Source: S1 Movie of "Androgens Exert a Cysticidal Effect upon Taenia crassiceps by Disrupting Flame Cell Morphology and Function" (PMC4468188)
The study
The authors culture cysticerci (larval stage) of the tapeworm Taenia crassiceps, ORF strain, taken from infected female mice, with testosterone or dihydrotestosterone, and examine parasite viability, cytoskeletal proteins (actin, tubulin, myosin) and flame cells, the ciliated basic units of the excretory system.

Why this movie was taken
It is the control for two hormone-treated movies. The caption says media control; the main text also mentions vehicle-treated parasites under this movie, so the exact control is slightly unsure. Live cysticerci were kept one or two days in vitro, punctured to drain the vesicular fluid, and the bladder wall was spread on a slide and viewed from its inner side. Single grey panel, Nomarsky DIC, no fluorescent marker, 60x objective, room temperature. The methods state 3.2 s per frame and 34 frames, but this file has 39, so timing is uncertain. No clock or scale bar is visible; the bottom of the last frame is black.

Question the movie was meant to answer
What do the shape and motion of flame cells look like in live tissue without hormone treatment?

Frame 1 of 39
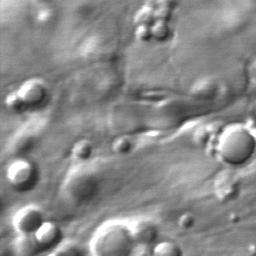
The drained bladder wall of the cysticercus is a thin living tissue: an outer syncytial tegument, with muscle fibres, cell bodies and excretory (protonephridial) tubules beneath it. In tapeworms generally, each tubule begins at a flame cell, whose packed tuft of cilia beats inside a barrel formed with the first tubule cell. The beat is thought to draw fluid through a slit-like filter and push it down the duct, helping the larva, which has no gut, handle water and waste. Dynein sliding along axonemal tubulin drives the beat, while actin probably helps support the barrel. Flame cells can therefore reveal cytoskeletal damage, and this hormone-free control sets the baseline for form and motion.

At the start the tissue looks structurally intact, with sharp boundaries, fine oblique fibres and smooth round inclusions, probably lipid droplets or calcareous corpuscles. A narrow spindle with parallel internal lines, lying along a tapering channel-like fold near the centre, could be a ciliary tuft or a collapsed duct. The blurred, cone-edged body in the close-up is another flame-cell candidate, slightly out of focus. Neither can be confirmed without movement, and at seconds per frame individual ciliary strokes would be missed, leaving only changes in tuft position or shape.

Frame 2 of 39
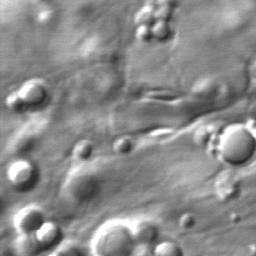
The flame cell is probably beating. The two long edges of the channel-like structure beside the large round inclusion change shape together, while neighbouring inclusions and fibres barely shift, so drift or whole-wall contraction cannot explain it. Along one edge the paired lines lengthen and slide toward the tapering end. Along the other, the bright streak stretches the same way and the bright ridge on the oblique fold fades, as expected if the surface there changed slope.

This suggests, correcting my first reading, that the spindle is only one margin of a larger flame: a broad ciliary tuft, based at the blunt end and narrowing toward its duct. In flame cells generally, dynein-driven bends run from base to tip and push fluid down the tubule. The shift fits that, but it could be part of one stroke or span several, so two frames give neither wave direction nor beat rate. A muscle twitch or fluid pulse in the duct remains possible. The blurred cone-edged body is unchanged, which weakens it as a second active flame cell.

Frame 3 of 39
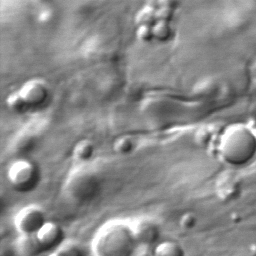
The flame cell is probably still beating, with its cilia bending together as one bundle. Both long margins reshape in step: the bent segment on each lies farther toward the tapering, presumably duct, end by a similar distance, while a new curved edge appears near the blunt end. The margin that was a nearly straight spindle is now a shallow S. Nearby droplets and fibres stay put, so the force arises within this structure, which weakens the case for a muscle twitch.

This is the pattern expected if dynein starts a new bend at the ciliary base as the previous one travels toward the tip, pushing fluid down the duct. It is the second shift in that direction, but if seconds really separate frames, these may be different strokes, so apparent travel gives neither true direction nor speed. The lines could be outer cilia or the barrel wall deformed by them; a fluid pulse remains possible. The blurred cone-edged body again stays still.

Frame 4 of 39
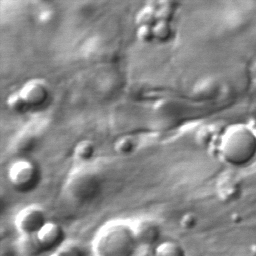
The flame's bend has moved on again toward the tapering end, and a new one seems to be forming behind it. The curved edge near the blunt end, the dark central hollow and the kink on the opposite margin have all advanced by a similar distance, while beyond them the S-shaped stretch of the first margin has flattened, as if the earlier bend were running out toward the ciliary tips. Behind the advancing edge, the paired lines close into a short, straight spindle, and the opposite margin shows a separate raised segment. The tuft therefore probably carries more than one bend at once, with its cilia held in phase.

The three steps so far are alike, each roughly a quarter to a third of the spacing between bends and all in one direction. Unrelated snapshots of different strokes would not be expected to line up like this, so the true frame interval may be much shorter than stated. A beat almost in step with the camera could still mimic it. The neighbouring droplets stay in place, still favouring local, dynein-driven bending over muscle contraction.

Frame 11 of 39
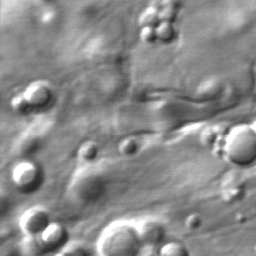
The flame cell is keeping up a regular beat: its cilia bend and return to nearly the same form, with a new curve near the blunt end and an older bend farther toward the duct. Along both margins, successive bends step toward the tapering end by a little over a quarter of a cycle per frame, so the pattern takes about 3.6 frames to repeat. A frame therefore looks most like the one four frames earlier, with the bends slightly farther along. This repetition makes an isolated muscle twitch or passive fluid pulse much less likely, and suggests that axonemal dynein still has ATP and an intact tubulin scaffold to work on.

The flame shows no obvious loss of length, width or bend size, nor does its channel swell or collapse. The wall and its inclusions have drifted slightly together, without contracting. At 3.2 s per frame, the apparent cycle would last nearly twelve seconds, improbably slow for cilia, so either the interval is shorter or many beats go unseen; true rate and wave direction remain unproven. The cone-edged body still shows no beat, so it is probably not an active flame.

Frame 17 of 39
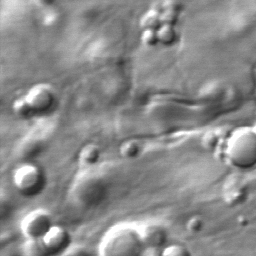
The flame cell keeps beating with its cilia in step, and nothing here suggests that it is tiring. A bend moves toward the tapering end along both margins. As it goes, a new short ridge appears behind it near the blunt end, lengthens and takes its place. The front of the shaded hollow stays nearly straight across the tuft as it advances with the margins, so the bend probably spans the whole bundle rather than running along a few outer cilia.

Every third frame the tuft comes close to its earlier form, but with the bends slightly less far along. The apparent cycle is therefore longer than three frames, about 3.4, and a little shorter than the roughly 3.6 measured just before. The beat may be quickening slightly, but a small change in frame timing, or in a faster beat sampled too sparsely, would look the same, so true rate and direction stay open.

Flame length, width and bend size look maintained, and the neighbouring droplets keep their shape and spacing while the wall drifts slightly as a whole. This fits continued ATP supply to dynein and an intact tubulin scaffold.

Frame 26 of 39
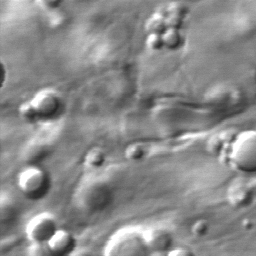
The flame cell is still beating in the same pattern, with no sign of stiffening or loss of coordination, but its apparent cycle keeps shortening. The tuft has almost the same form, relative to its neighbouring droplets, as nine frames earlier, because it has passed through three cycles. That averages three frames per cycle, yet the bends advance by just under a third of a cycle per frame at first and well over a third by now, so each cycle takes fewer frames than the last. Within a cycle, the hollow's leading edge still steps toward the tapering end before a new one appears near the blunt end. If that direction is real and frames are evenly spaced, the cilia are beating faster; if the wave truly runs the other way, the same trend would mean slowing.

Behind the moving bends, a faint cross-edge at the blunt end keeps its place in the tissue. It is probably the ciliary base, where basal bodies anchor the tuft to the flame cell; a firm anchor would let dynein sliding become bending.

The bladder wall has drifted as a sheet, keeping droplet spacing, so muscle contraction is not evident. The cone-edged body moves only with that drift.

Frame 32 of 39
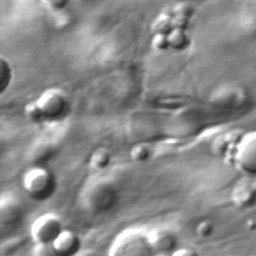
The flame cell is still beating with full-sized, coordinated bends, so the hormone-free tissue shows no sign of failing. The tuft now has its leading bend farther toward the duct, with a new spindle-shaped ridge behind it, but this is just a different point in the same cycle. Five frames after the previous view it had recovered almost exactly that earlier form, implying that its dynein-driven bending is highly reproducible.

That return took two cycles, about two and a half frames each, so the apparent cycle has gone on shortening from roughly 3.6 frames early in the recording. The spacing between successive bends along the tuft has stayed about the same, so the change is in how far the pattern moves between frames, not in the shape of the wave. The cilia may be beating faster, as they might if the tissue were warming or its fluid changing, but nothing here reports that. Lengthening frame intervals, or sparse sampling of a faster beat, could also produce it; true rate and wave direction stay unproven.

The cross-edge at the blunt end, probably the ciliary base, stays fixed relative to neighbouring droplets as the wall drifts together, so anchorage looks intact.

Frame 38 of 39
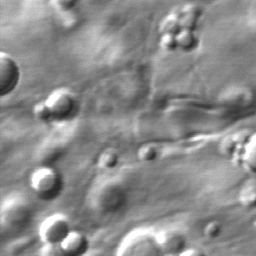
The flame cell is still beating in the same coordinated way as the recording nears its end, so this hormone-free tissue shows no failure of its ciliary machinery. Five frames after the previous view, the tuft again shows a short spindle-shaped ridge near the blunt end, but now its bends have gone slightly beyond two full cycles. One frame later, that ridge has opened into longer, curved lines reaching toward the duct, and the opposite margin has changed with it. This last form closely matches the tuft seven frames earlier, three cycles back.

The apparent cycle is therefore slightly shorter again, about 2.4 frames. Bends would then advance about 0.43 cycle per frame, but 0.57 cycle backward would look the same, so base-to-tip travel rests mainly on where the base seems to lie and on the smooth growth of the step from about a quarter of a cycle, where following a bend was easier.

The granular, rounded area beside the blunt end is possibly the flame cell's own body; in the related tapeworm Taenia solium, the body attaches to the flame through striated ciliary rootlets [PMC3055865]. It, the base and the droplets drift together, so the cilia, not muscle, probably drive the motion. The cone-edged body again only drifts.

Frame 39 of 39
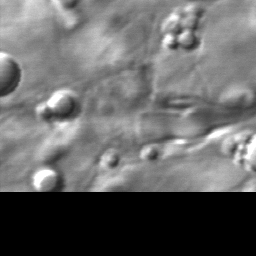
The flame cell is still beating at full size when the recording stops. On both margins the bend has moved toward the duct by far more than the slight drift of the neighbouring droplets. Behind it, a short spindle has re-formed near the blunt end, and the opposite margin has gained a separate raised segment. The leading edge of the hollow between them has advanced too, so the cilia probably still bend as one bundle. The form closely repeats that of seven frames earlier, three cycles back, so the apparent cycle ends at about 2.3 frames, against roughly 3.6 early on, with no loss of bend size on the way.

The faint basal cross-edge keeps its place beside the possible cell body, as expected of anchored cilia. The final image stops part way down, cutting off most of the cone-edged body. It also suggests that each image is built line by line, in which case many beats per frame should have slanted the straight bend front across the tuft, so heavy undersampling now looks less likely.

This hormone-free baseline is therefore one intact flame with sustained, coordinated motion, implying working dynein, tubulin scaffold and ATP supply. It does not establish true beat rate, wave direction or fluid flow, nor how typical this cell is.

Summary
The flame cell heads an excretory tubule. In flatworms generally, dynein bends its packed cilia, which are thought to draw fluid through a filter and drive it down the duct. Here one flame, identified by its motion, beats throughout. By frame 3 its bends have changed on both margins and the hollow between them has moved; the bend front stays nearly straight across the tuft, so the cilia probably bend as one bundle. Bends appear to run from the blunt end toward the tapering, presumably duct, end. The same forms keep returning, but the apparent cycle shortens smoothly, from about 3.6 frames early (frames 4 to 11) to 3.0 in the middle (17 to 26) and 2.4 late (32 to 38), roughly 13 cycles in all if each step is the shortest one. Bend size and spacing hold steady. The bladder wall drifts as a sheet, and neither the inclusions nor the cone-edged body shows the flame's rhythm, so wall contraction does not drive the beat. Frame numbers are the only safe times: at the stated 3.2 s per frame the movie lasts about two minutes and a cycle would take 7 to 12 s, implausibly slow for cilia, so that interval is doubtful.

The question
Partly answered. In hormone-free tissue, this flame is a broad tuft with a blunt, probably basal end, two curved margins and a taper toward the presumed duct. Its motion is sustained, coordinated and repetitive. Frames 1 to 4 best show the bends moving; frames 3 and 17, 26 and 31, and 32 and 39 show the form returning; frames 37 to 39 show beating to the end. The movie does not give true beat rate, proven wave direction, fluid flow or individual cilia. It shows one confirmed flame without replicates, and whether vehicle was present is unclear, so it is a qualitative baseline and cannot by itself show a hormone effect. Flames also beat to the end of both hormone-treated movies, so the presence of beating alone does not separate control from treatment.

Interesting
1. The apparent rhythm changes steadily: the bends advance about 0.27 cycle per frame early and 0.43 late. If they run toward the duct and frames are even, the cilia sped up by more than half, perhaps through warming or a change in the fluid. If the wave runs backward, 0.73 falling to 0.57 cycle per frame would be slowing; lengthening frame intervals are a third possibility. I am sure of the trend, not of its cause; high-speed DIC with timestamps and temperature control would test it.

2. The tuft carries nearly two bends at once, with constant spacing while the cycle shortens. The cilia may be coupled mechanically or by the fluid between them, giving a pump-like wave; links between neighbouring axonemes have been described in Taenia solium flames [PMC3055865]. I am fairly sure of the coordination, less of the cause. High-speed imaging at several focal depths, with tracer beads or dye in the duct, would test wave and flow.

3. Nearby droplets show little or no oscillation, while the faint basal edge stays fixed. The barrel and anchorage may confine the force; in T. solium an actin belt surrounds the anterior part of the flame [PMC3055865]. Confidence is low to moderate; track droplets at high speed before and after actin disruption, and stain basal bodies and actin.

